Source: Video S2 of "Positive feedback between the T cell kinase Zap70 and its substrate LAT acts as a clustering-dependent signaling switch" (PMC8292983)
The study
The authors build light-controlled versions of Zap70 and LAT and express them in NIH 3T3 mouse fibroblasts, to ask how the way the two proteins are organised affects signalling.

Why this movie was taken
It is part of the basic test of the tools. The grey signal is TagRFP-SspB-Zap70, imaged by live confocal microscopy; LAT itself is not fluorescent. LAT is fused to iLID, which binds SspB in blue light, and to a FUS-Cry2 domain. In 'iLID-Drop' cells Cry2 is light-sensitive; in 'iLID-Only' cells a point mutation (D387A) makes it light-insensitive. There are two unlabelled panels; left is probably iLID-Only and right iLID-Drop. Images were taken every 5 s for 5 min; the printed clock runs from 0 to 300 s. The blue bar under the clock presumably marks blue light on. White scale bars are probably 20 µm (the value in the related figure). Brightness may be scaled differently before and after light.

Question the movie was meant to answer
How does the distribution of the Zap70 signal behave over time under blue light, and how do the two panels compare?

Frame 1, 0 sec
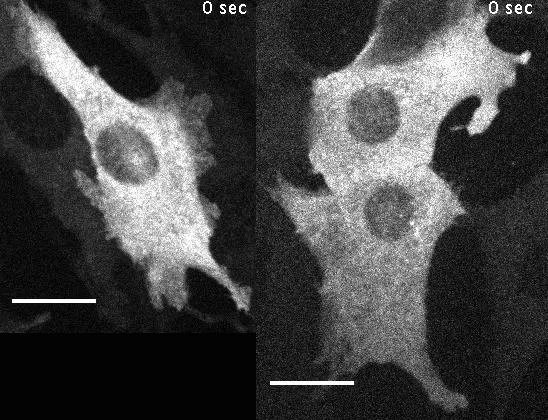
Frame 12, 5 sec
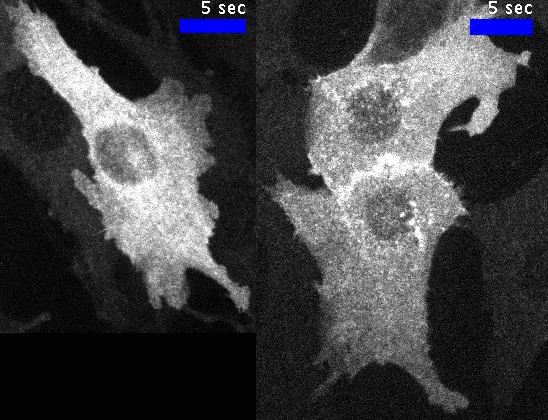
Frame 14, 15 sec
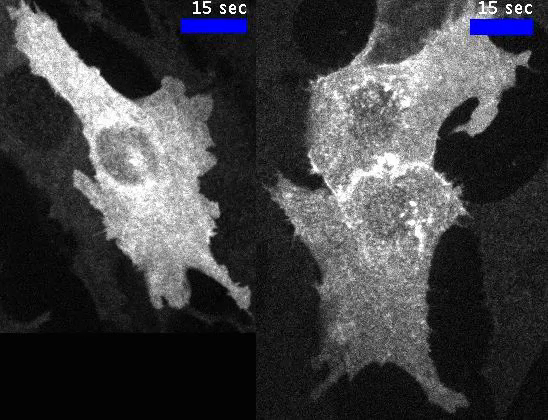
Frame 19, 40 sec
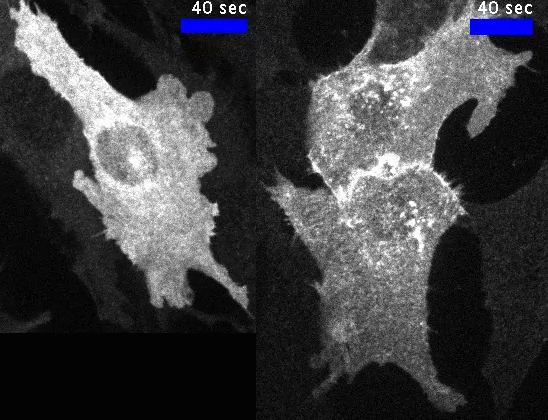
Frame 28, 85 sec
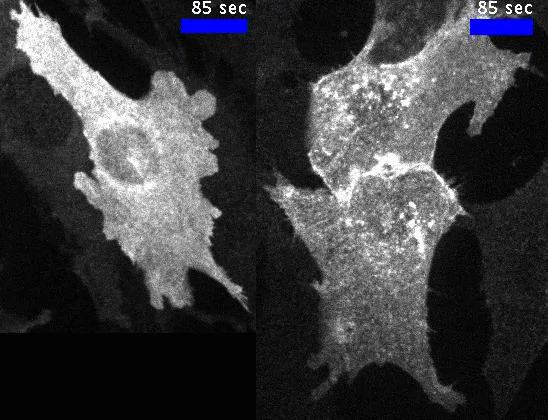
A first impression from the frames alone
Zap70 specks present before light predict where the brightest assemblies form. Seen: a few Zap70 specks lie beside the lower nucleus at 0 s. By 5-15 s the strongest spots and an elongated streak occupy the same place, and they enlarge until about 85 s. The upper cell shows no equally clear dark specks. Inference: assembly may be templated by an existing compartment or by small dark-state LAT-Zap70 clusters, rather than nucleating at random. This matters because pre-existing sites would set where and how fast light-made condensates form.

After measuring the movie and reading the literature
Faint dark specks sit where bright spots follow
In one fibroblast, a few faint Zap70 specks beside the nucleus before blue light lie where some of the brightest internal spots appear 5 seconds later, but the same place match is found in two control cells that cannot cluster and is missing in another clustering cell, so it does not show that the specks seed the clusters.

LAT is a membrane protein; Zap70 here is cytosolic until blue light joins it to LAT. The proposal was that specks present in the dark decide where light-made clusters form. The key control speaks against a clustering cause: bright lit spots also fall on dark bright points in two of two iLID-Only cells of S1 and S2, which cannot cluster, as in four of five iLID-Drop cells; the S1 iLID-Drop cell shows no match (p 0.73).

What is seen: in the lower S2 cell a few weak specks lie beside the nucleus in the single dark image, for the eleven dark frames are copies. Their strength depends on the measure, z about 6 in one and 4.6 in a stricter one where noise minima reach 4.1. Five seconds later, without drift, spots and a streak fill that place, and the five strongest internal spots lie on the top 7% of dark values. So the place match in this cell is real.

What went against it: the brightest dark speck scarcely gained, and lit strength did not follow dark strength (rho 0.23), although it did in S3. Several dark maxima came to nothing; one strong spot and the bright cell-cell contact had almost no precursor. Growth goes on after 85 s. Of four other Zap70 movies only S3 repeats clear matching specks, in both cells measured.

The plainest reading, about 50%, is that LAT already lies on an internal membrane and light coats it with Zap70. One of two iLID-Only cells supports this: in S1 a perinuclear patch rises from 0.92 to 1.43 of cytoplasm; the S2 cell is uninformative. Weak dark binding (13 uM in the authors' table) could make the densest part faintly visible. LAT-independent TagRFP deposits (25%), shared cell texture with noise (12%), true dark nuclei (8%) and stray light (5%) remain. None can be settled: there is no LAT label, organelle marker, no-LAT control or second dark frame, and the dark image is scaled separately and partly saturated.

An internal LAT pool is well known in T cells, and ectopic LAT uses a Golgi-dependent route in non-T cells. The source paper does not discuss dark specks or internal LAT in the passages and figures viewed, and Figure 1D leaves most of this cell outside its crop. What remains new is small: a coincidence in three fibroblasts, and a caution that some internal 'clusters' of this tool may be recruitment to existing membranes.

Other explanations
1. LAT-independent TagRFP deposits (lysosome, aggregate) or autofluorescence near the later patch: about 25%. For: brightest speck hardly gains (0.78 to 0.82); S3 specks persist. Against: neighbours with weaker dark signal gain 0.26-0.54. Not testable here.
2. Shared cell texture (thickness, organelle exclusion) plus chance bright noise, giving a place match in any cell over the first seconds: about 12%. For: iLID-Only cells match too (2 of 2), and dark minima reach 4.1 in the lower cell. Against: the specks are compact and the patch is the brightest internal site.
3. Dark LAT-Zap70 clusters acting as true nuclei: about 8%. For: place match in 4 of 5 iLID-Drop cells. Against: same match without functional Cry2, no dose relation in this cell, S1 Drop has none.
4. Stray light before the first frame: about 5%. S3 and S4 show faint cell edges before the bar; the contact here is flat.

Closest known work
Nearest opened: PMC7916135: LAT is at the plasma membrane and more abundantly on intracellular membranes, cycling to the Golgi. Same: internal LAT pool. Differs: T cells, no light tool.
PMC6599081 (opened): GMAP210 tethers LAT vesicles to the Golgi, also for LAT expressed in non-T mIMCD-3 cells. Differs: epithelial, no optogenetics.
PMC12071625 (opened): distinguishes new plasma-membrane LAT assemblies from pre-existing vesicles and clusters. Differs: TCR-triggered.
Abstract only: PMC5964120, LAT microclusters precede vesicles; PMC10979500, dark background of organelle-targeted optogenetic recruitment; PMC5482817, Cry2 clustering determinants.
Left as new: only that, in one S2 cell and two S3 cells of a fibroblast optogenetic LAT-Zap70 tool, dark specks coincide with early lit spots.

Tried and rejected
Drift: rejected. Speck motion in the dark: untestable, frames 1-11 identical. Place match as proof of templating: rejected, iLID-Only matches too. Dark brightness predicting lit brightness: not in S2 lower (rho 0.23, p 0.41) or S1 Drop (0.004), yes in S3. Internal recruitment in the S2 iLID-Only cell: uninformative. First peak test included nuclear-rim gradients; repeated with mask, which lowered the specks from z 6 to about 4.6. The 1.6x-cytoplasm area was dropped because cytoplasm falls about 20%. S4 and S5, first judged by eye, were measured in a check. Literature searches on seeds and lysosomal TagRFP: no direct precedent.

